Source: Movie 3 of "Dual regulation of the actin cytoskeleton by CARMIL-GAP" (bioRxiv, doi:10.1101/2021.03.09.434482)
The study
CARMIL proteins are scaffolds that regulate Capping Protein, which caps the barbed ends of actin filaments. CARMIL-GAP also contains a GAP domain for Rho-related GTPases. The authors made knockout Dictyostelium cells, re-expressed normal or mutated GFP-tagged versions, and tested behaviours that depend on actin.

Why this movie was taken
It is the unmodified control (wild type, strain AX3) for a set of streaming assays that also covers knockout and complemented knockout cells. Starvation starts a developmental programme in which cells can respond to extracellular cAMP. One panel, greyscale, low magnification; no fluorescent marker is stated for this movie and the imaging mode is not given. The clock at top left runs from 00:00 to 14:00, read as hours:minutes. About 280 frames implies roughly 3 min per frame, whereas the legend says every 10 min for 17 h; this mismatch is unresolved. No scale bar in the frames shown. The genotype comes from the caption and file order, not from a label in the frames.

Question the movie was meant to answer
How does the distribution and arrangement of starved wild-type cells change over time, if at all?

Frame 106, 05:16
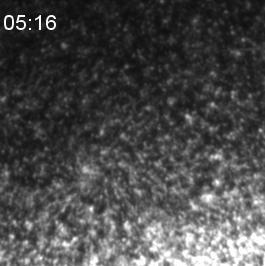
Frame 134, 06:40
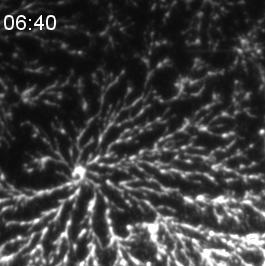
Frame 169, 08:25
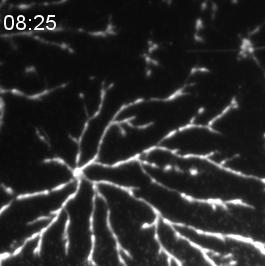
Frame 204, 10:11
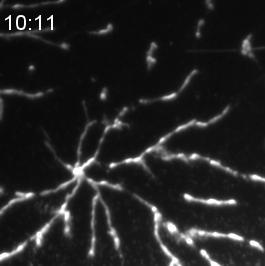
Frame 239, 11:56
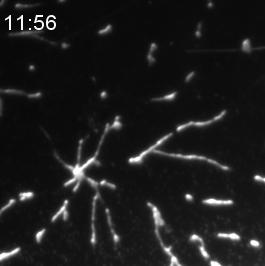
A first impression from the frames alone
A stream tip stays pinned for about eight hours, near a clump that formed before streaming. Seen: small bright clumps with a dark gap on their centre-facing side sit here at 05:10-05:34. By 05:58-06:22 they have become a bright ledge. Its inner end then stays within a few per cent of the field width through 14:00, although a thin link joins it to the main centre until about 09:20. Nearby cells travel and the focus below the middle shifts inward. Established: cells in a guided stream should move toward the source. Inference: the later break may be set up around 05:10 by a local organiser, such as a losing cAMP source, a collision line between wave domains, or an unusually adhesive clump. It would then not be a random late failure of a thin link. The notes describe the immobile tip only around 08:25-10:11 and do not trace it to the early clump.

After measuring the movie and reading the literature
An early clump precedes one stream break
In one wild-type movie, one patch of starving amoebae that bunched up before streams formed ended up as the front of a stream piece that later broke off, but breaks elsewhere in the same movie did not start at early clumps, and in the last hours most of the field had also stopped moving.

When Dictyostelium starves, cells move toward a signalling centre, line up into streams, and late streams break into pieces. The first reader proposed that one break was prepared hours ahead by a clump and that the tip there stayed pinned for eight hours.

The test a general claim needs went against it. Inner ends of late fragments, traced back, are no richer in early clumps or gaps than random late stream pixels (23 ends, p=0.61 and 0.80; 24 ends, p=0.37 and 0.36). What follows concerns one ledge in one movie.

The clump is real. Nothing stands out there in means up to frame 80. Two bright patches with a dark wedge on their centre-facing side appear by frame 104, ranking 3rd and 21st of 179 peaks. Kymograph streaks run from them into the later tip, and forward flow tracking ends within about 3 px of it. Cells are not resolved.

The pinning is overstated. The tip patch moved 5.0 px in frames 132-168 against a median of 10.0, about the slowest tenth; the second patch moved 10.2 px. The tip area was not slower than the field at frames 103-121. After about frame 195 almost everything stopped, so the last four hours carry little information. The bead even separated from its segment at about frame 212-220.

The useful addition is the gap. A dark notch lies ahead of the tip from frame 118, is bridged by about frame 150, and reopens as link material runs inward at about 0.4-0.7 px per frame while the tip makes less than 0.2. So this break was not a purely late accident. A slow dense patch behind a sparse one is my simplest reading, but the cause is untested.

A local organiser is neither shown nor excluded. Flow ahead of and outside the clump points to the main centre, yet flow just below it points partly toward the clump early on. Brightness waves are sampled about twice per cycle, so domains cannot be mapped.

None of four other movies shows an early clump preceding a break; two do not stream, and Movie 10 has a ledge beside a scratch without a break. There is no second wild-type movie.

Fig 6 prints the same field without comment on the break. Lagging clumps in a gradient and late stream breaking are known. What is left as new is one selected example.

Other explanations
1) Local losing cAMP source or self-trapping clump: 20%, cause untested. For: late slow tip; convergence on N at frames 117-144 (-0.029, -0.014 against field sd 0.014, 0.017); just below the clump, flow at frames 95-106 is mostly upward, toward the ledge (-0.08,-0.14). Against: flow ahead of, above and outside the clump runs toward the main centre or away from the clump, not radially into it; stream compaction also gives convergence.
2) Wave-domain or collision boundary: 5%, untested. A rhythm exists (sampled peak 6.14 min, 2.8-4.0 times the shuffled maximum in frames 61-100), but it lies at Nyquist, so phase and direction are aliased. A phase node lies near x=190, close to the clump, in frames 41-84 and has moved by 77-100.
3) Unusual adhesion or an invisible substrate defect: 12%, untested. For: late slow tip. Against: no mark seen; the patch slid several px.
4) Purely late random failure of a thin link: 7%. For: no early-clump association in the field; link was bridged for a time. Against: notch at this site from frame 118.
5) Drift, saturation or display artefact: 1%.

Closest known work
Nearest opened: PMC3642071 (passages). Wild-type streams in an imposed gradient are unstable toward clumps; simulated clumps keep their cells and hardly move along the gradient because local secretion overcomes the imposed signal. Same: a clump lagging in a guiding gradient. Differs: imposed gradient, swirling clumps, no tracing of break sites.
PMC6592521 (passages): wild-type streams break at about 10 h; break-up tied to counting factor and adhesion. Same: kind and timing of break. Differs: no tracing to earlier clumps.
PMC6408547 (passages): model in which centres arise at high density and, with only free phosphodiesterase, streams break once clumps form. Differs: no experiment on break sites.
PMC5396852, PMC2699541: abstracts only.
Left as new: one traced example of a clump and gap preceding one break.

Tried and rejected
Static scratch or dust under the tip: none seen. Tip as sink of a separate flow basin: not seen ahead of or outside the clump, though flow below it at frames 95-106 points toward it. Early clumps predicting break ends: no association against the stream-pixel null; 31% of 26 ends lay above the whole-field 80th percentile, but that baseline ignores that stream material is denser anyway. Wave map: aliased. Threshold tracking of the inner end jumped at frames 128 and 216 when components split; kymograph and templates used instead. First script failed on an import.

